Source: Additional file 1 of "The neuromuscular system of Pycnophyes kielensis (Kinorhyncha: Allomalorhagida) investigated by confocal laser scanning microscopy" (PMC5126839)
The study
The author describes the external form, muscles and nervous system of Pycnophyes kielensis, a microscopic marine animal (kinorhynchs are generally under 1 mm long) collected from intertidal mud on the island of Sylt, Germany. The rest of the work uses fixed specimens, with electron microscopy, fluorescent stains and 3D reconstruction. The body has a head (introvert) carrying rings of spine-like scalids, a neck, and a trunk of 11 segments ending in two lateral terminal spines.

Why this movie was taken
It accompanies the description of outer morphology and shows living animals. Two specimens are filmed in between sand grains. It is a single-panel colour view that looks like ordinary light microscopy; there is no fluorescent marker, and colours are those of the animals and the surrounding material. No experimental treatment is described. The paper gives no frame interval, playback speed or scale for the movie, and no clock or scale bar is visible in the first and last frames.

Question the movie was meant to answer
How do living P. kielensis behave and move among sediment grains?

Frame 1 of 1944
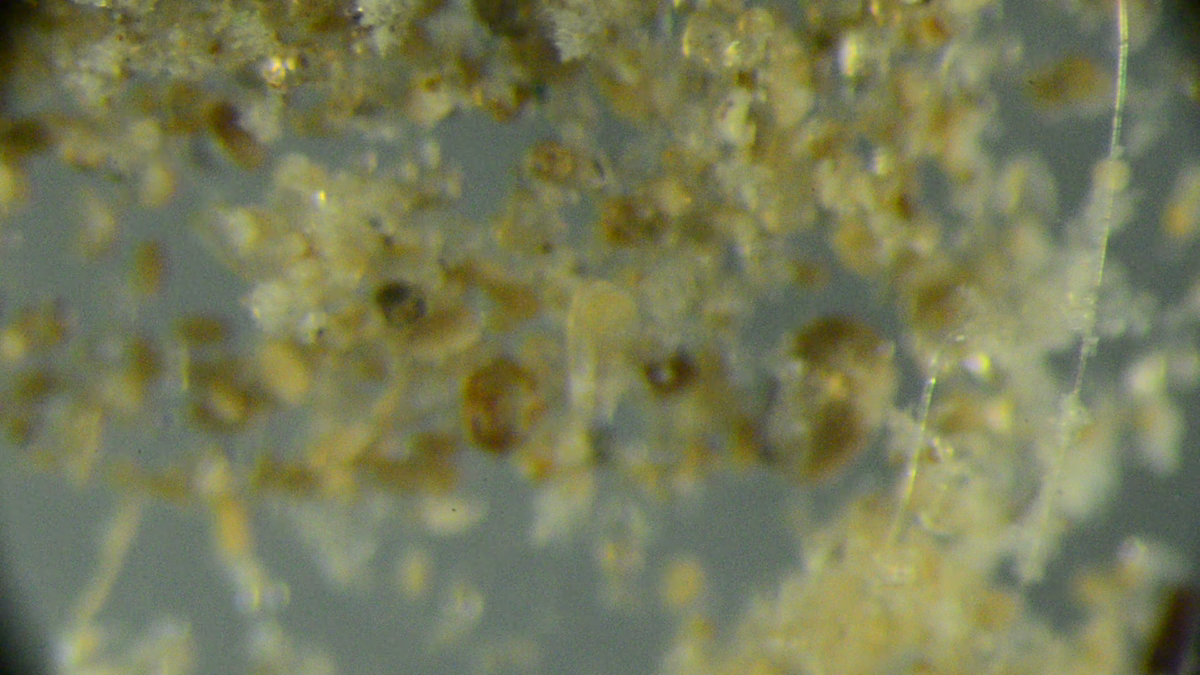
Pycnophyes kielensis lives by pushing through mud, and its body works as a hydraulic burrowing machine. In kinorhynchs generally, an armoured trunk of 11 jointed cuticular segments encloses a fluid-filled cavity. Dorsoventral muscles flatten the trunk and raise internal pressure, which helps push out the introvert (PMC4021568); its rings of scalids sweep backward and grip the sediment, then retractor muscles pull the head in or draw the trunk up behind the anchored scalids. Longitudinal muscles between segments bend the trunk, and a ring-shaped brain with a ventral nerve cord coordinates the cycle. Kinorhynchs lack locomotory cilia, so they cannot glide or swim as many neighbouring meiofauna do. The movie asks how this fixed-tissue anatomy is used by living animals among grains.

At this moment the habitat is clearer than its inhabitants. Mineral grains, pale flocs of probably organic detritus and a few thin filaments, perhaps algal or cyanobacterial, form a loose mesh with open water between clumps, offering both footholds and obstacles. Neither kinorhynch can be identified with confidence, because no segmented trunk, scalid crown or paired terminal spines stands out. The best candidate is a pale, smooth, upright column with a rounded top near a dark brown grain, unlike the irregular grains around it. A single still cannot show whether it is active, so movement will have to reveal it.

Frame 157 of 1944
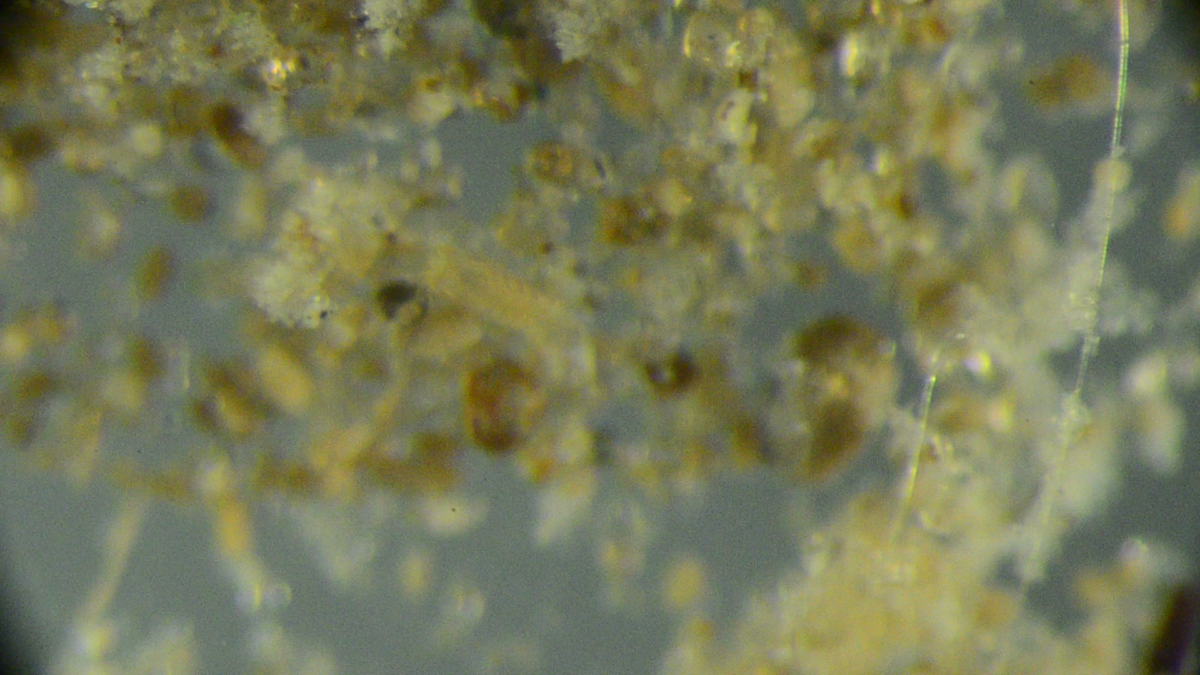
One P. kielensis is now clearly active, probing for a route and then threading its trunk through the gap it finds. It is the pale upright column with a rounded top from the first frame. The front end arches over, swings down across the dark brown grain, then straightens toward the small dark grain beside the floc, while the rear stays near its starting place. By the end more of the trunk lies along this new oblique course, so bending has become modest forward progress.

The tip alternates between a fringed and a smooth, blunt outline, which fits repeated eversion and withdrawal of the introvert, although individual scalids are not resolved. Probably trunk pressure pushes the head out and retractors pull it back, while unequal contraction of longitudinal muscles on the two sides steers. Most nearby grains barely move, so the animal is mainly working through existing spaces. Whether the scalids grip or merely touch remains unclear.

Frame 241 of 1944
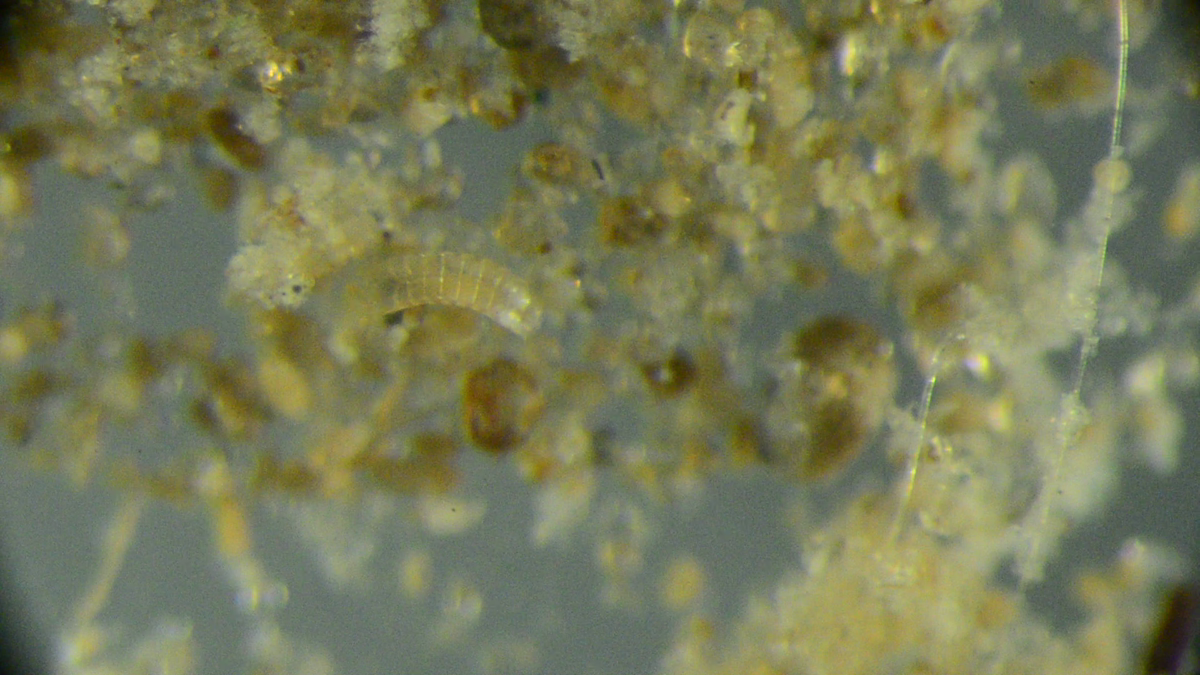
The kinorhynch opens its head against one side of the small dark grain, backs off, then drives its front end into the neighbouring floc. The front first bends down beside the grain with a crown of short spines spread at its tip, and as it swings back the spines stand out against the dark surface. These are scalids on an everted introvert. The front then straightens toward the floc and finally arches with its forward part lost among the particles. The rear follows slightly, and the floc itself ends up displaced away from the animal. This refines my earlier view that it works only through existing spaces: loose detritus yields, while most of the larger grains stay put.

Sharper focus now shows regular cross-bands, the joints between stiff cuticular segments. The trunk curves smoothly because each joint turns a little, probably as longitudinal muscles shorten along the concave side while the plates and body fluid resist collapse. The spines touch the dark grain without visibly moving it, so contact is shown but grip is not, and the head is hidden by the time the animal meets the floc, leaving feeding there unproven.

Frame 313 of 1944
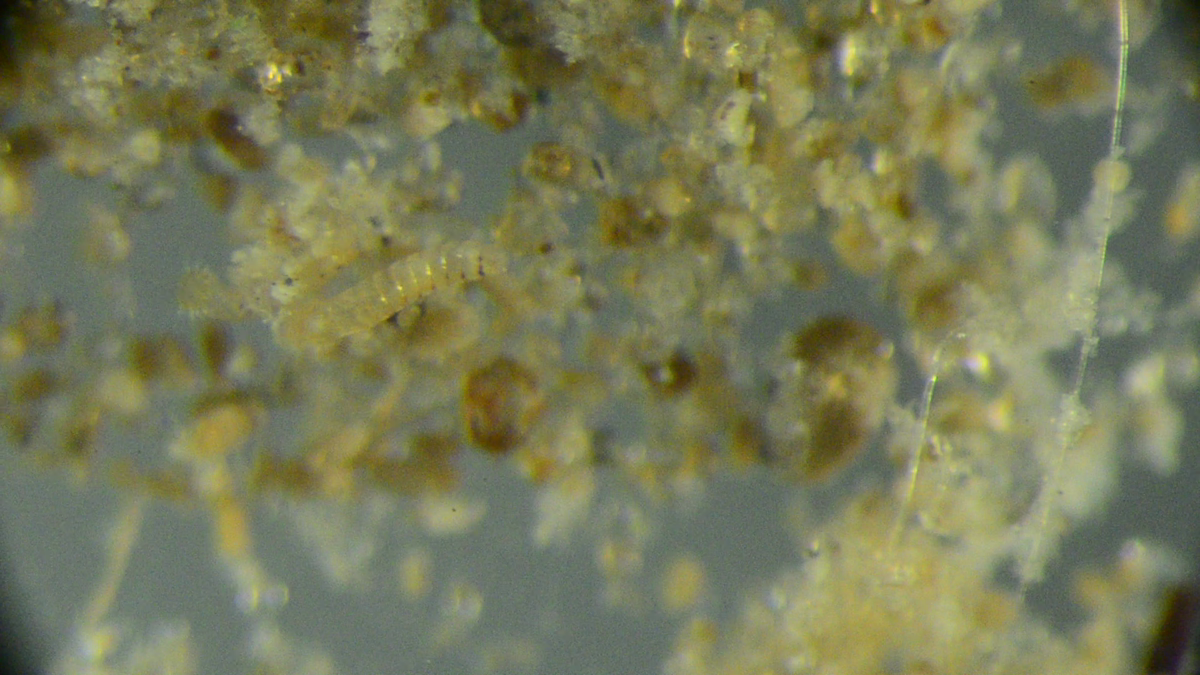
A second kinorhynch comes into view, working along the floc and pushing its head into open water beyond it. Its trunk, blurred because it lies out of focus, arches along the floc's underside behind the first animal and hooks down past the floc's edge. Its broad, translucent front meets a pale clump as several loose grains just ahead are shoved away and turned. It then narrows to a smooth tip, swings outward, and opens into a rounded head ringed with fine radiating points. Those points are scalids, so the introvert has been withdrawn and everted again. Trunk pressure probably drives it out and retractors pull it in. In open water the scalids have little to grip, so this looks like probing rather than a power stroke.

The first animal's rear follows only a little and swings the other way, as its arched trunk straightens beside the small dark grain, which stays put and may serve as a pivot. Longitudinal muscles on opposite sides probably contract in turn. Its front stays blurred against the floc, so the state of its own head is unclear.

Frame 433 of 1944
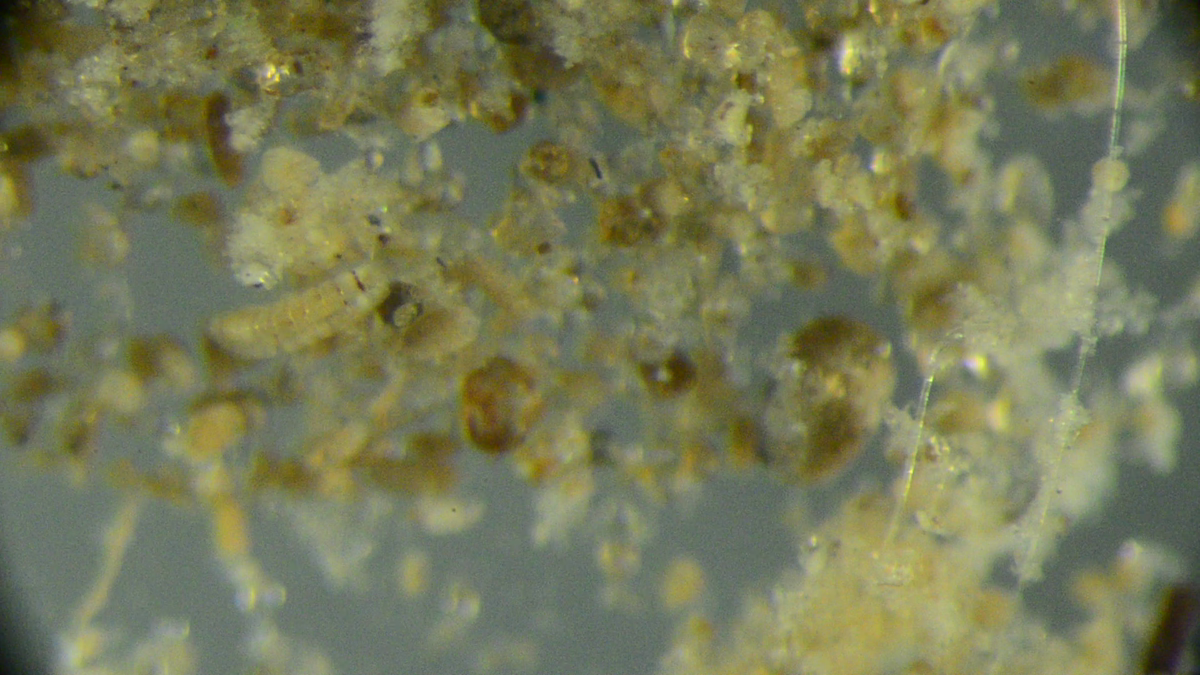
The first kinorhynch carries its whole trunk forward and then opens its head, while the second sweeps its own head around the floc's far side. The first animal's rear, marked by dark cross-bands, slides past the small dark grain and advances about two-thirds of a trunk length. Most of that comes early, when the rear catches up with a front that moves much less, so the visible body shortens. This fits a trunk being drawn up behind an anchored head, though tilt could contribute and the contact is hidden. A bristly, translucent introvert then extends, its scalid tips outlined against a dark grain, and by the end it has given way to a smooth, blunt tip on a nearly straight body. The eversion and withdrawal are clear, but little of the rear's advance follows them, so the movie does not tie this stroke to scalid grip.

The second animal's fringed head swings along the floc, withdraws to a bright blunt tip, and its banded front curls up against the floc and out of sight. Longitudinal muscles probably make these bends on both trunks. The floc and a neighbouring elongated grain also shift.

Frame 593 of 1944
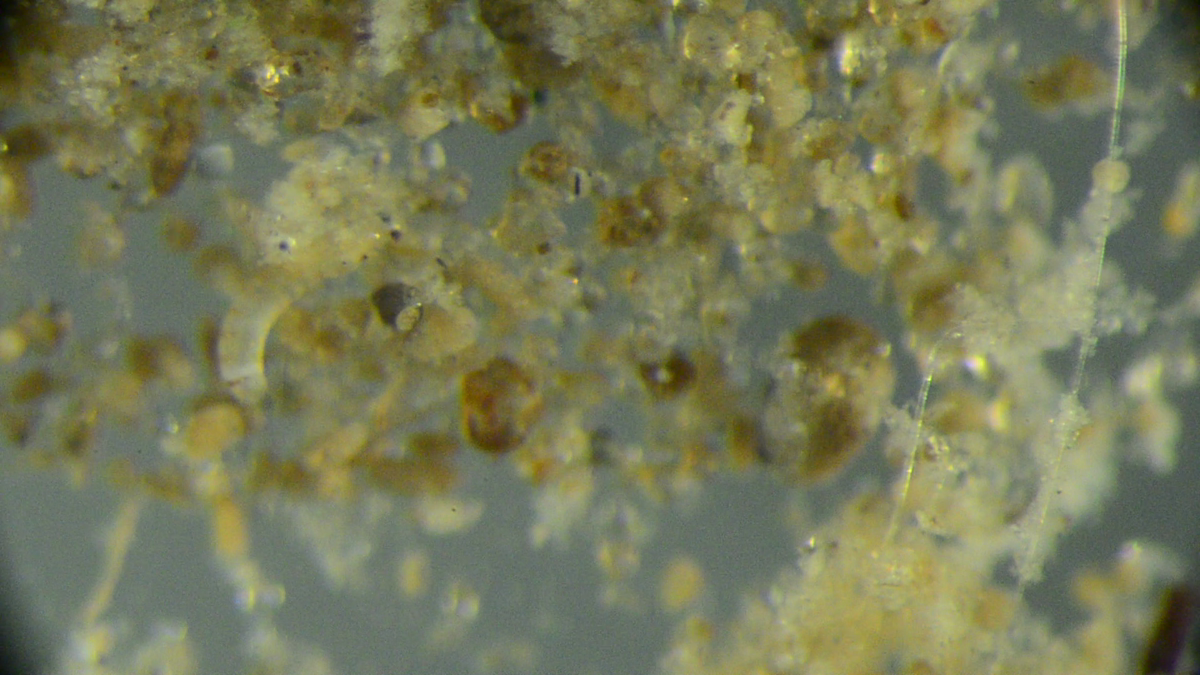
The first kinorhynch reverses course, doubling its front trunk back beneath the floc while its rear swings out. The body quickly folds into a tight C, with the dark-banded end curled below and the front passing behind another trunk on the floc's underside. That second trunk ends in its own rounded, dark-marked tip, so two rears are visible at once: these are two animals. A thin projection trailing briefly from the first animal's banded end is probably a terminal spine, supporting its identification as the rear.

The fold then opens more slowly: the rear unbends and points away from the floc, while the front stays buried. Longitudinal muscles probably shortened along the concave side, then relaxed or were opposed. Rotation shared across many joints lets the armoured trunk turn this sharply without kinking.

Midway, the second animal pushes a banded, dark-spotted front from the floc's far side and opens a translucent head with spreading scalids in open water. The head then withdraws, leaving a blunt tip that curls back into the floc. This is a complete eversion and retraction, but the scalids meet little they could grip.

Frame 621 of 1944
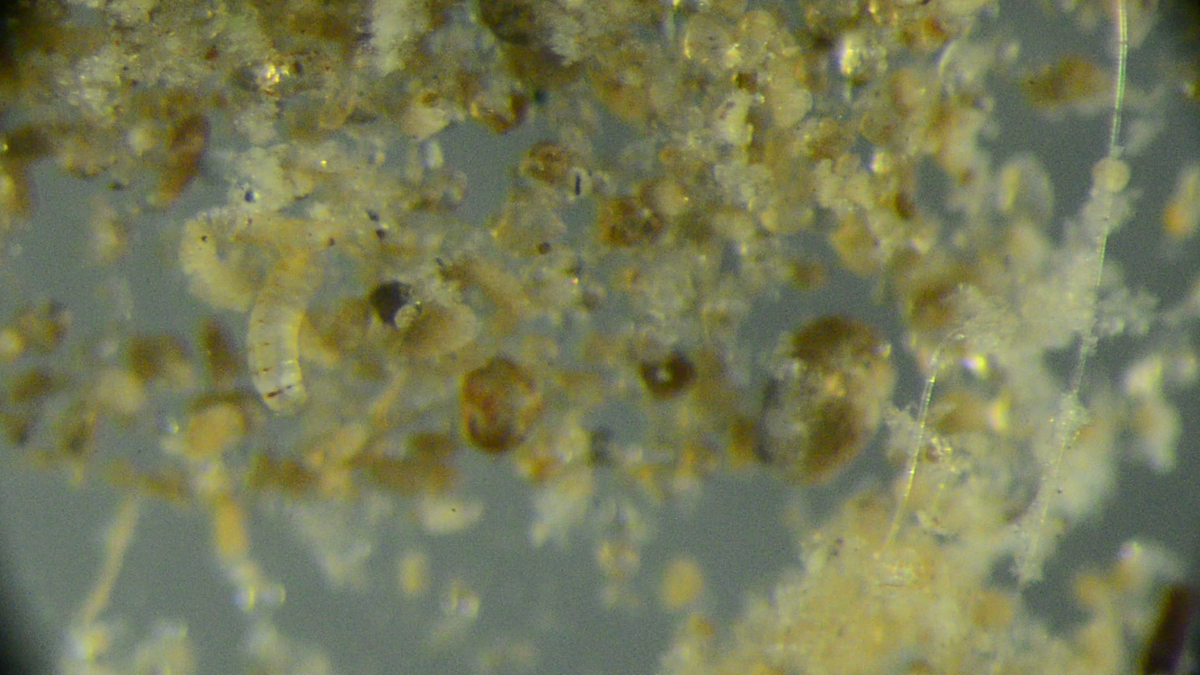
Both kinorhynchs stay close to their positions while a pale clump, probably detritus, swings out between them. It appears quickly from behind the first animal's trunk and then barely moves. The clump is smooth and blurred, with a rounded body bearing one dark dot at its tip, and it shows no segment borders. The second animal's trunk lies separately above it, along the floc's underside, with a dark mark at its rounded rear. The clump is therefore more likely debris levered out by one of the trunks than a trunk itself, though what moved it is hidden.

Late in the interval a curved row of bright points appears between floc and clump. Their regular spacing fits segment margins on the second animal's bending front; scalids cannot be excluded, and neither grip nor feeding is shown.

The first animal mostly holds its bend, then straightens slightly, probably as longitudinal muscles on the concave side relax. Dark marks now repeat at its segment borders, perhaps the thickened cuticle (pachycycli) that stiffens each segment. The floc and the elongated grain shift, so the support yields.

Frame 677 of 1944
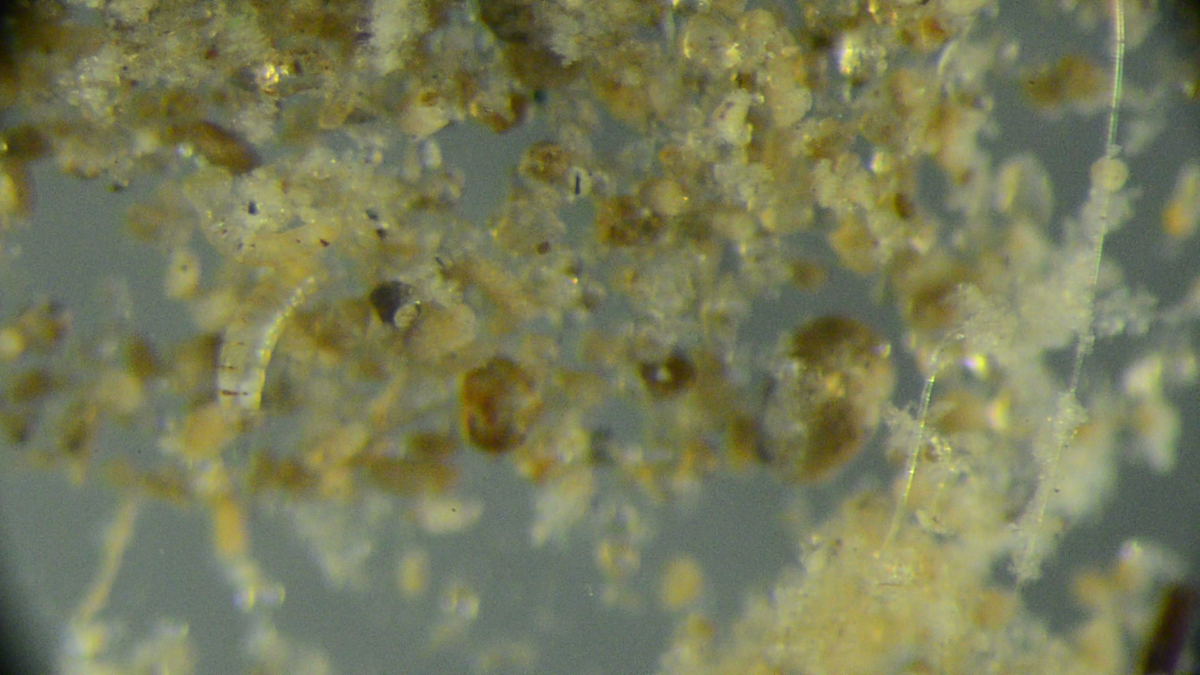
The second kinorhynch straightens along the floc's underside, probably pushes its head out, then curls back around the floc. Its trunk comes clear midway, with a dark mark at the rounded rear and a cluster of dark spots nearer the front. While it is straight, a faint translucent extension lies beyond the spots, fitting an everted introvert, although scalids are not resolved. Late in the interval the front bends up against the floc, probably as longitudinal muscles on that side shorten. The elongated grain turns through roughly a right angle, probably because the trunk pushes the floc against it. The pale, dotted body separates visibly from the blurred lump beside it, supporting its reading as a loose particle.

Meanwhile the first animal's rear swings away from the small dark grain and its trunk curves more strongly, mostly at the end. Its profile narrows and a beaded edge comes into view, suggesting the trunk also rolls about its long axis. Uneven longitudinal contraction could curve it, with body pressure keeping it stiff. The beads are probably segment margins seen edge-on.

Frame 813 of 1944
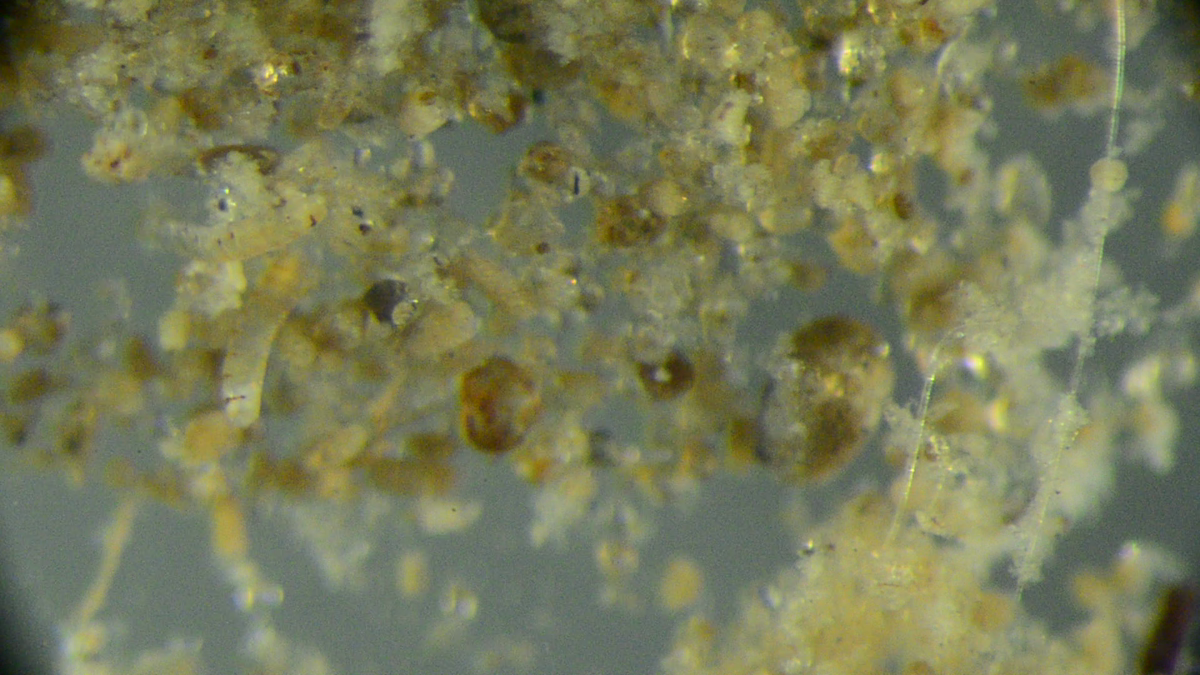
The second kinorhynch, lying along the floc's underside, comes clearly into view and pushes its front into open water. It stays partly hidden at first, then late in the interval shows as a banded body whose translucent, fringed tip reaches past the detritus. This is probably an everted introvert, driven out by trunk pressure, though individual scalids and any grip remain unresolved. The opposite end is its rounded, dark-marked rear, which hardly moves, so the animal reaches out from a fixed rear rather than travelling.

The first animal's rear hardly travels either. Midway, its beaded edge disappears, its visible face broadens and a smooth, rounded end emerges, fitting a roll back about the long axis; uneven muscle contraction could produce this.

The elongated grain tips edge-on and pale clumps turn beside the trunks, probably pushed by them. The rounded body at the margin turns together with its pale clump, supporting the reading that it is detritus rather than a head.

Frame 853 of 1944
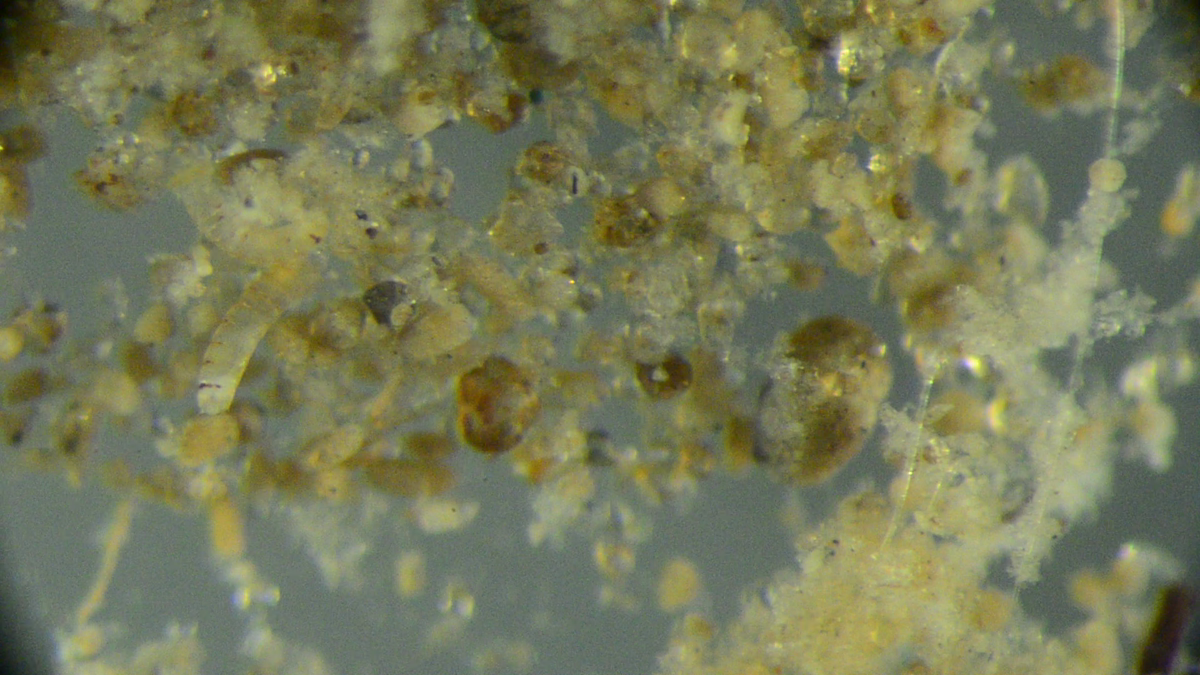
The second kinorhynch wraps its trunk around the floc, turning its front from open water back onto the detritus. At first it holds nearly straight with its translucent tip extended. Then the front curls up quickly, a firmer, rounded end replaces the fringe, and the body settles into a C reaching toward the elongated grain. The dark-marked rear barely moves, so this is a reorientation rather than forward travel. Longitudinal muscles on the floc side probably shortened, with the turn shared among many segment joints; dark marks spaced along the concave edge fit those borders. The loss of the fringe suggests that retractors withdrew the introvert before or during the turn, though a change of tilt could also hide it.

The first animal's rear swings slowly outward, and a row of marks becomes clearer along one margin, fitting a slight bend and roll. Its front remains hidden beneath the other animal and the floc. Neither scalid grip nor feeding can be seen.

